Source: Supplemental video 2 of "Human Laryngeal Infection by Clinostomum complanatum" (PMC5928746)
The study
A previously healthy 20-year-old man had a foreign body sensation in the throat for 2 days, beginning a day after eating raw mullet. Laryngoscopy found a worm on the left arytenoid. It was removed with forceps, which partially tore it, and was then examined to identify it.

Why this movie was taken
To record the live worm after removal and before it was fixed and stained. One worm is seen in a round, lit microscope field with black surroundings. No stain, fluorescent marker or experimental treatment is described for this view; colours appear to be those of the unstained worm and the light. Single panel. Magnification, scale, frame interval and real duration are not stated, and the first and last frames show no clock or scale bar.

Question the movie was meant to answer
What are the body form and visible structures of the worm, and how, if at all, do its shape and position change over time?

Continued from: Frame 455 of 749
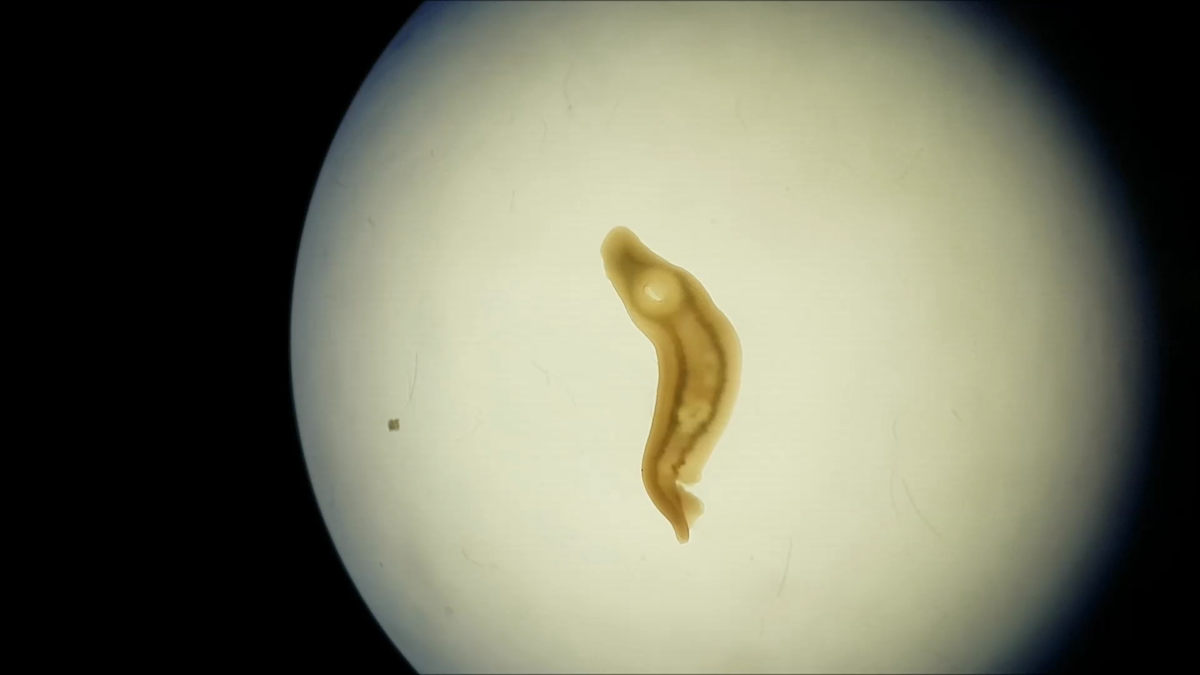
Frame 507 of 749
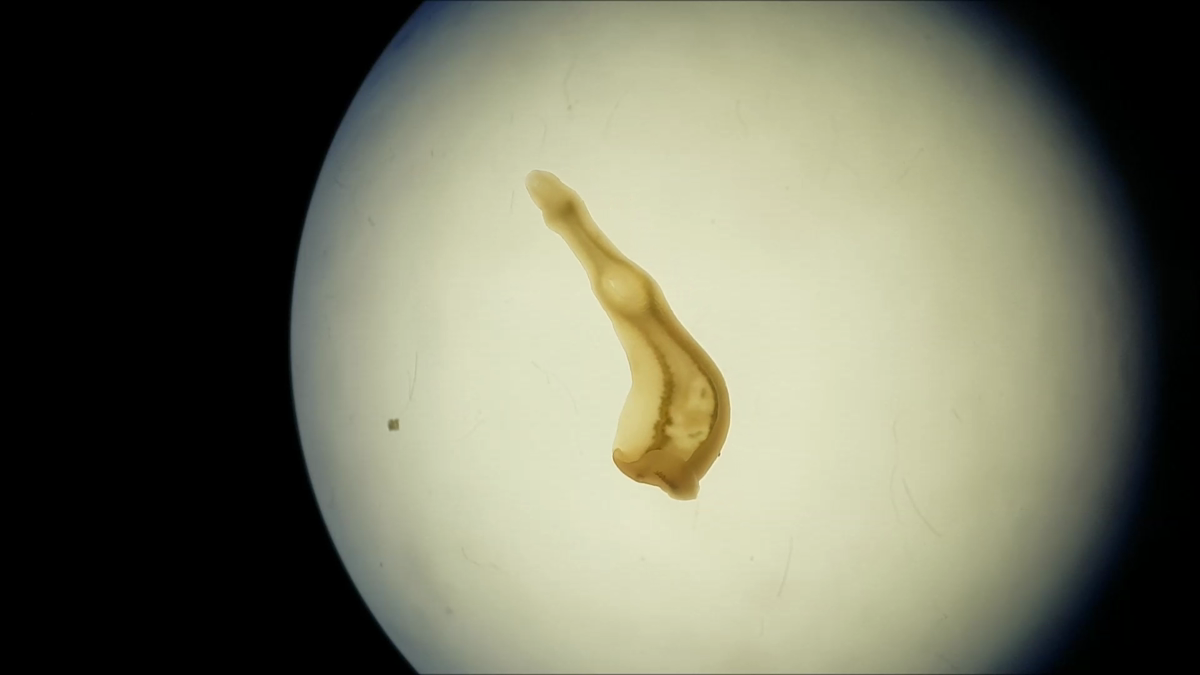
The fluke drives its two ends in opposite ways: the tail folds over the ventral face while the forebody lengthens to nearly twice its earlier reach. While the neck is already lengthening, the rolled tail spreads abruptly into a broad flap across the ventral face. The same fold earlier came with a shortened front, so this pairing strengthens the case for regional muscle control. Ventral longitudinal muscles probably pull the rear over, while circular muscles squeeze the forebody into a thin neck. In other flukes the region in front of the ventral sucker also has the densest extra musculature [PMC4571110]. The flap carries two ragged caecal lines, so both caeca continue behind the notch.

The neck stretches steadily, leaving a wider, shouldered head with a dark spot at its base, perhaps where the gut forks. This supports an oral collar. The ventral sucker becomes oval and its slit nearly closes, probably under this stretch. It shifts sideways only late, so the reach looks more like probing than crawling.

The flap later narrows to a rim, and the torn-side margin rolls inward. The broadened rear exposes two pale areas between the caeca, one holding a dark spot and the other a short dark line. Two bodies in line here would suit the tandem testes of Clinostomum [PMC10877748], though nothing unstained proves it.

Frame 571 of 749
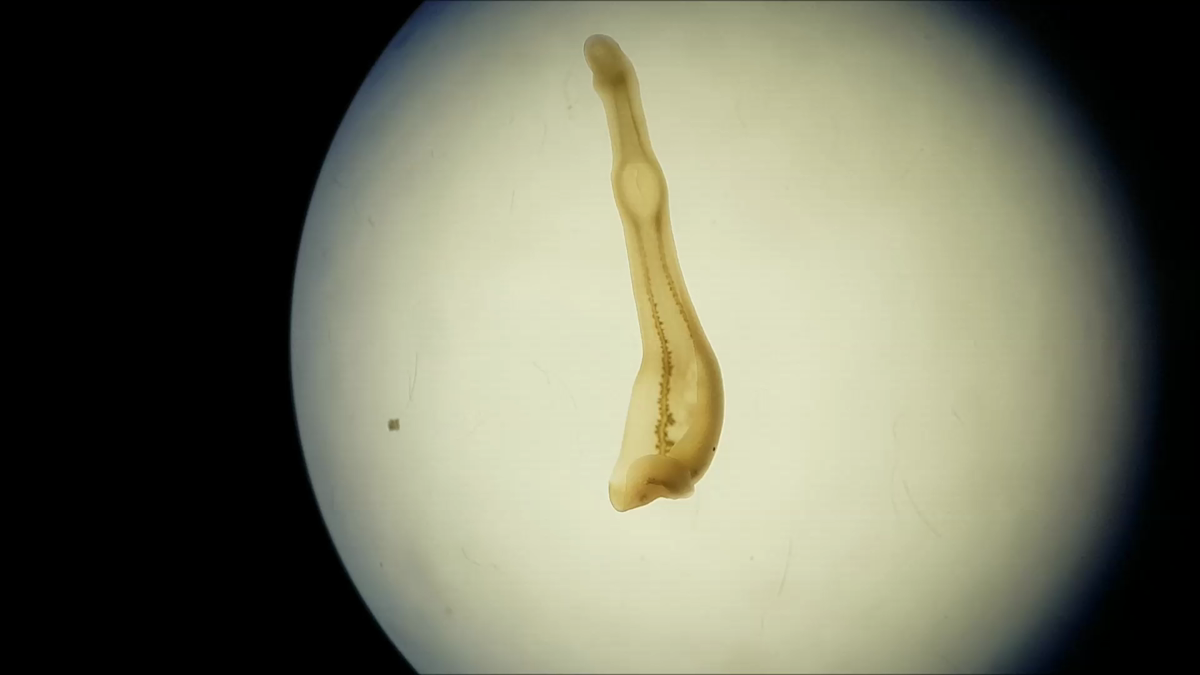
The fluke now extends its reach back into the trunk, swinging and lengthening the front while part of its tail unfolds. The neck first swings toward the rolled-margin side with its head bent that way; elongation almost pauses, then resumes as the neck straightens and the head finally tips back. Flank muscles probably steer, while a spreading circular-muscle squeeze supplies the stretch.

The ventral sucker is carried forward by more than its own length, so it is not anchored. Its slit stays narrowed to a thin line, and its thick muscular wall probably resists the squeeze, leaving a bulge in the thinned body. At the rear, the intact-side corner of the tail opens out early as a pale, rounded tip, while the torn side stays folded and continuous with the rolled margin. The hind end moves back with this opening and then holds its place, perhaps by surface friction. This could be the reaching half of a crawl, but the rear has not followed.

Stretching reveals beaded caeca with small side pouches, and a thin dark line runs from near the dark spot past the sucker. Both fit Clinostomum, in which the gut forks just behind the pharynx and the caeca carry small diverticula behind the ventral sucker [PMC4078730].

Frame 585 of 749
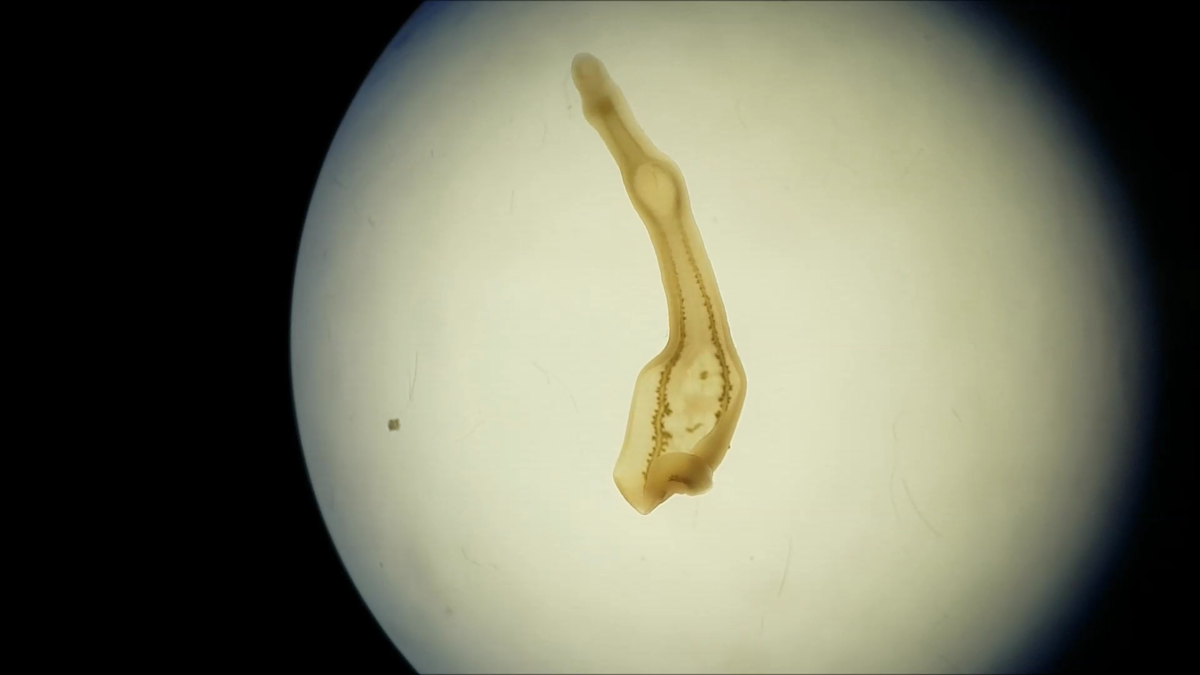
The fluke stops reaching farther and turns its outstretched front toward the intact flank, while the rolled torn-side margin opens. The front first straightens and edges forward, then swings, fastest at the end, as the neck shortens slightly. The ventral sucker and trunk bow toward the torn side, so longitudinal muscles on the intact flank are probably shortening while circular muscles keep the forebody thin. The sucker again moves sideways and is not anchored. Its slit stays a faint line.

Unrolling is gradual and broadens the rear, leaving an abrupt shoulder where the thin trunk meets it. The tail's torn side stays folded and the hind end slides only a little sideways, so margin and tail are controlled partly independently, and the rear still does not follow as in a crawl.

The margin again uncovers the torn-side caecum and the pale area with its dark spot and short line. These marks could be gut contents or parts of the reproductive complex. The area passes a little less light than the intact margin beside it, so thin, stretched tissue explains its paleness and nothing there points to damage; a reproductive complex remains the likelier reading.

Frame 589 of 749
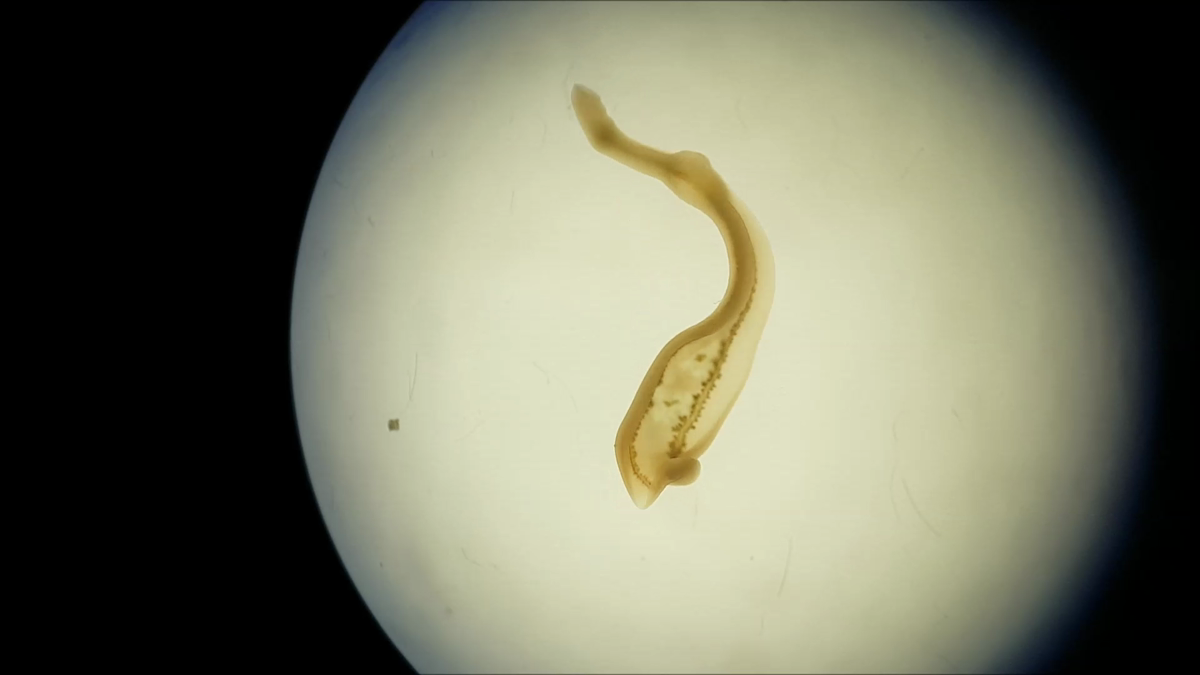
The fluke deepens the bend toward its intact flank and, in the same quick movement, rolls that flank out of view. The trunk bows into a C while the head tips partly forward, giving an S-shaped front. The tip lies less far forward, but the path from sucker to tip keeps about the same length, so this is bending rather than retraction. Longitudinal muscles on the intact side probably pull while circular muscles keep the neck thin.

Rolling shows in how the organs shift: the sucker becomes a bulge on the outer curve, the torn-side caecum moves inward beside a widening pale strip, and the opposite caecum meets a dark edge. That edge is probably folded tissue, so the inner margin may be curling as well; oblique fibres could add twist.

The tail flap then clears the ventral face abruptly, leaving a knob at the notch, while the hind tip hardly moves. The dark spot and short line travel with the trunk, so they belong to the worm rather than the background.

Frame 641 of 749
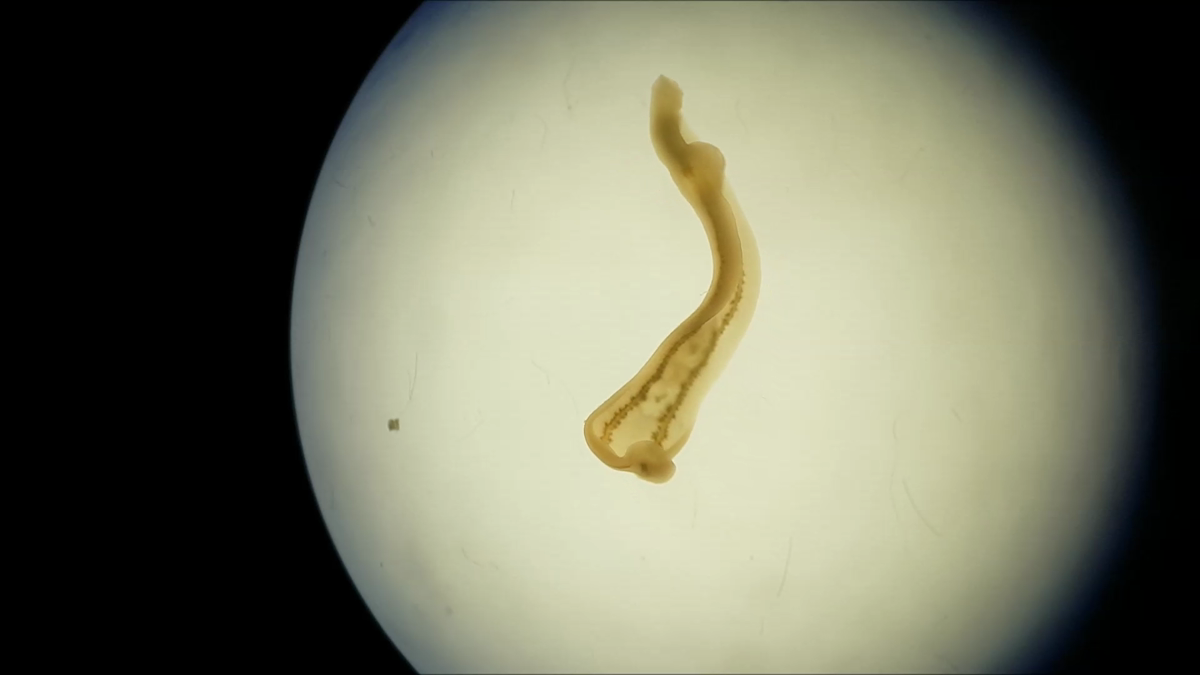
The fluke tightens its bend toward the intact flank, holds it, then opens it while retracting its forebody and refolding its tail. The neck first swings until it lies across the body axis, and after a near-still hold it returns forward, fastest at the end. Intact-side longitudinal muscles probably contract, sustain the pull, then relax. The path from sucker to tip is now about a quarter shorter and the neck thicker, so longitudinal muscles are probably shortening it on both sides as the circular squeeze eases. Unlike the preceding bend, this is true retraction.

The tail stays open through the hold and curls over only late and quickly, as the front straightens, again showing regional control. The rolled intact margin opens at the rear but persists along the trunk, exposing that side's beaded caecum. As the rear trunk narrows, the pale area between the caeca dims somewhat and keeps its two dark marks, as expected if a tissue layer thickens when squeezed. The hind end gains no clear forward ground, so the reach has not become a crawl.

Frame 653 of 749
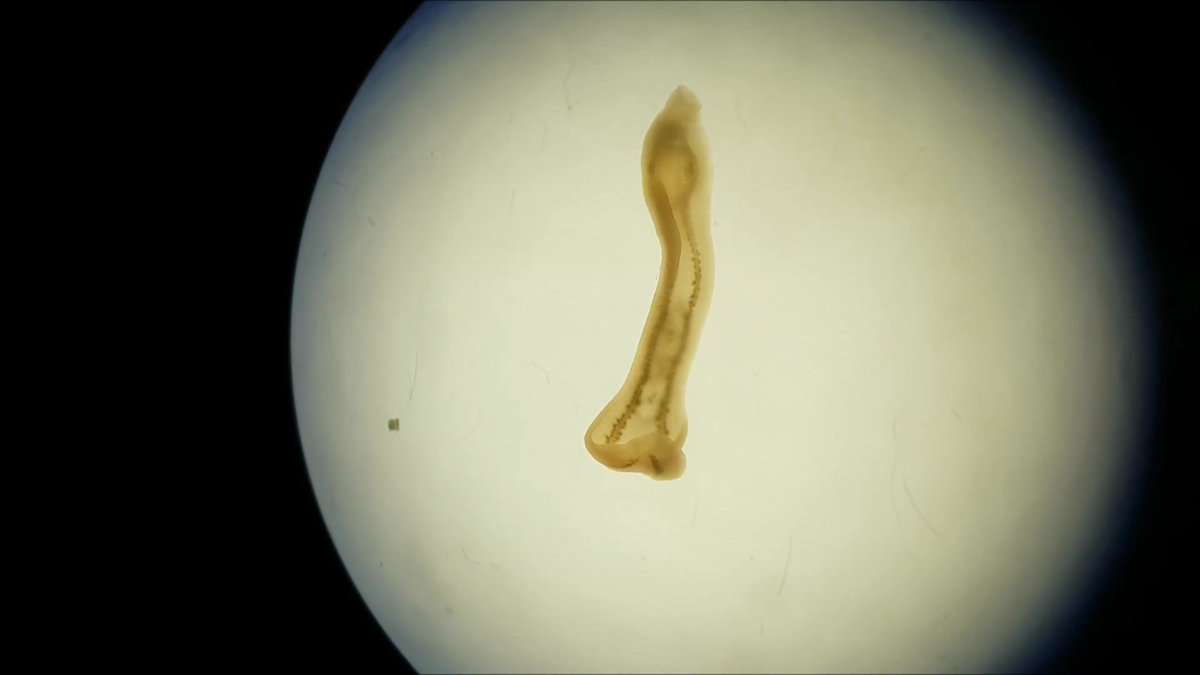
The fluke straightens its bend toward the intact flank and unrolls its forebody, so the ventral face turns back into view. The change starts slowly, then quickens. The ventral sucker, which had bulged from the outer curve, returns to the midline as a thick-walled ring, and a pale torn-side margin spreads out beyond it. Body roll must therefore have helped produce that bulge.

The worm becomes slightly shorter as it straightens, so relaxing the inner flank alone is unlikely to explain it; longitudinal muscles on the torn, outer flank probably shorten too. The forebody broadens around the sucker as the circular squeeze eases, continuing the retraction, while the tip stays narrow. Farther back the trunk narrows instead and the caeca draw together, again showing regional control.

The folded intact margin shrinks to a narrow band behind the sucker but has not fully opened. The tail stays folded, with short dark lines in the flap that are probably caecal ends, and the hind end barely moves.

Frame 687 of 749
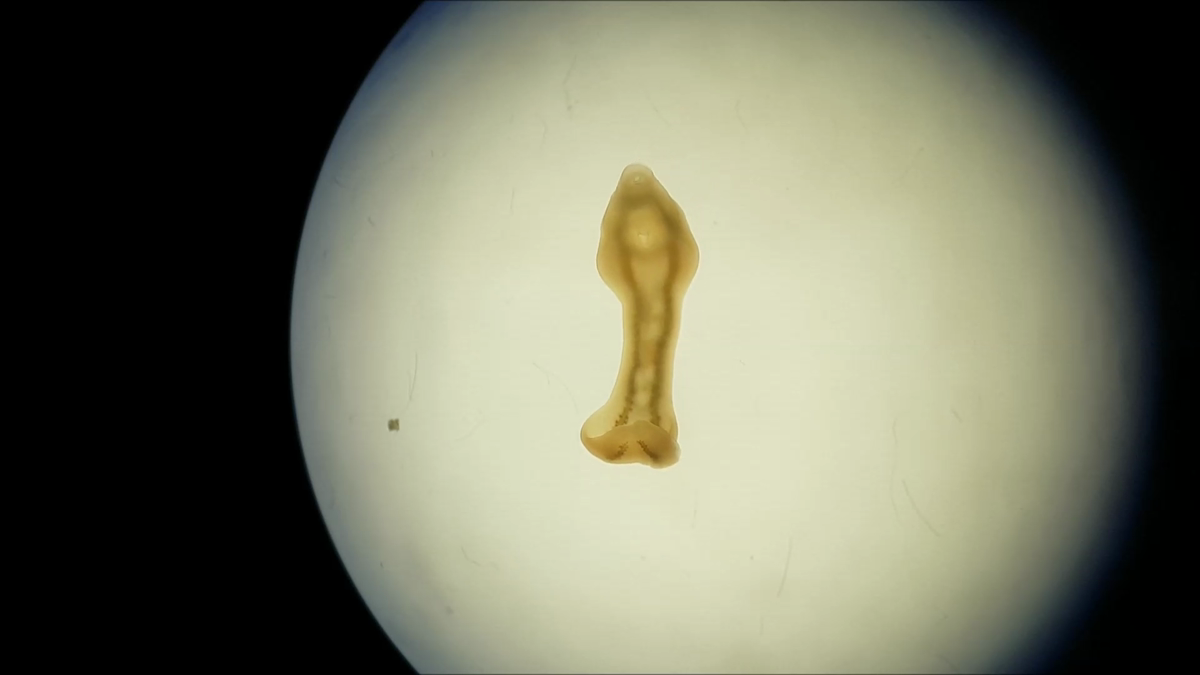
The fluke cancels its reach, pulling its front back toward a nearly stationary rear and becoming about a quarter shorter. Retraction slows toward the end. Most of the shortening lies behind the ventral sucker, which is drawn back almost as far as the tip, so it is still not anchored. Longitudinal muscles on both flanks are probably contracting, since the trunk stays nearly straight and the caeca shorten into thicker, less clearly beaded lines. The trunk does not widen in step, so circular or transverse muscles probably keep it narrow while tissue is pushed into the forebody, which spreads into a broad diamond around the sucker, or thickens out of view.

The intact margin unrolls early, leaving the caeca nearly symmetrical. A small ring with a pale centre then becomes clear at the rounded tip, the best evidence yet for the oral sucker. The tail stays folded, and two short converging lines in the flap strengthen the view that both caecal ends lie there. The rear edges forward only slightly, far less than the front retreats, so this is not a completed crawling step.

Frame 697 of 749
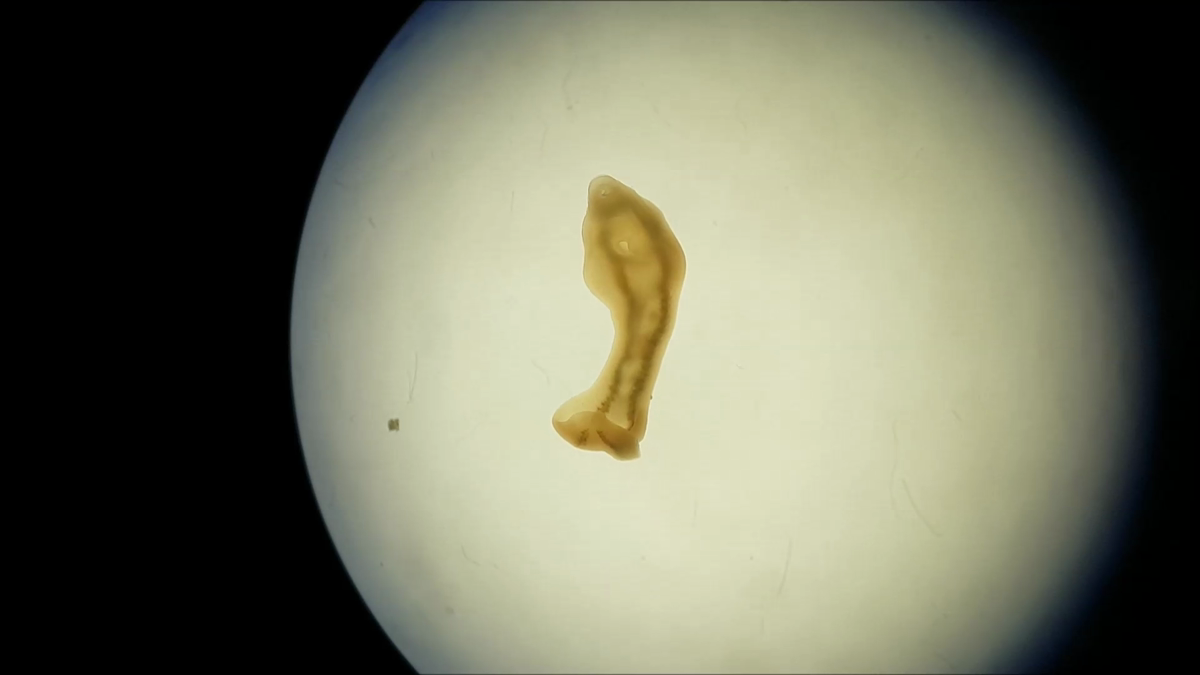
The fluke stops retracting and bends its whole trunk into a shallow C, and its folded rear, which barely moved through the last several changes, now joins in. Both ends swing toward the flank with the broad, pale hind shoulder while the middle stays almost in place, so this is bending rather than drift. Longitudinal muscles along that inner flank are probably shortening. Most of the swing comes early and the posture then holds, suggesting a sustained pull.

The inner forebody bulges and the opposite caecum nears the outer margin, consistent with tissue bunching on the shortened side or a slight roll; the sucker's slit stays in view, so any roll is small. The ventral sucker moves sideways with the front and the rear slides by about a third of its width, so neither is firmly anchored; friction had probably held the rear during the reach. The tail stays folded throughout, showing that its ventral contraction can persist through a side bend. The worm gains no forward ground.

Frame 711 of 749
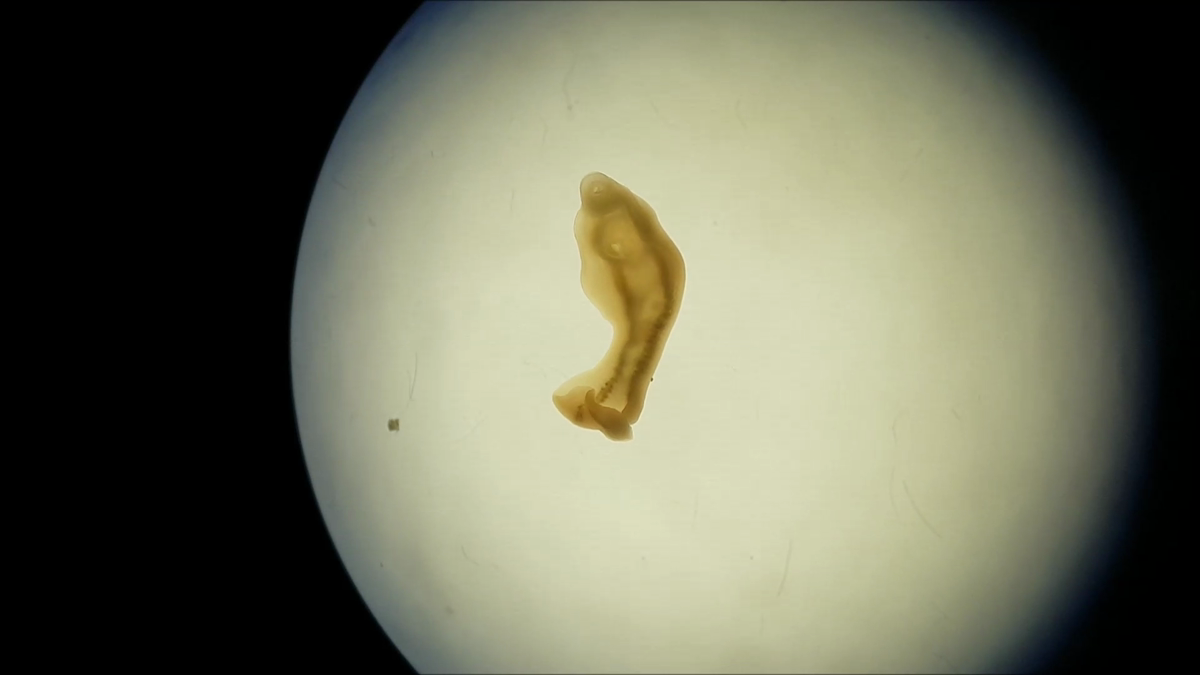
The fluke deepens its bend toward the flank with the broad hind shoulder and, for the first time, draws its rear forward while the front keeps its ground. After a slow start, the hind shoulder and folded tail advance together by less than a tenth of body length, then slow, while the tip edges slightly forward. Longitudinal muscles on the inner flank are probably shortening, and some shortening on the outer side could help pull the rear up. This resembles the follow-through missing from earlier reaches, but the front had already retreated, so it gains little overall.

The ventral sucker shifts a little sideways, mostly with the front's swing, then stays nearly still. It could be gripping, though bending could produce the same motion. Its rim looks rounder while the inner pale margin broadens and the outer caecum nears its edge, suggesting slight roll or tissue bunching.

The tail flap also curls farther, raising a narrow dark ridge beside the beaded caecal ends, so its ventral muscles are probably still contracting rather than merely holding.

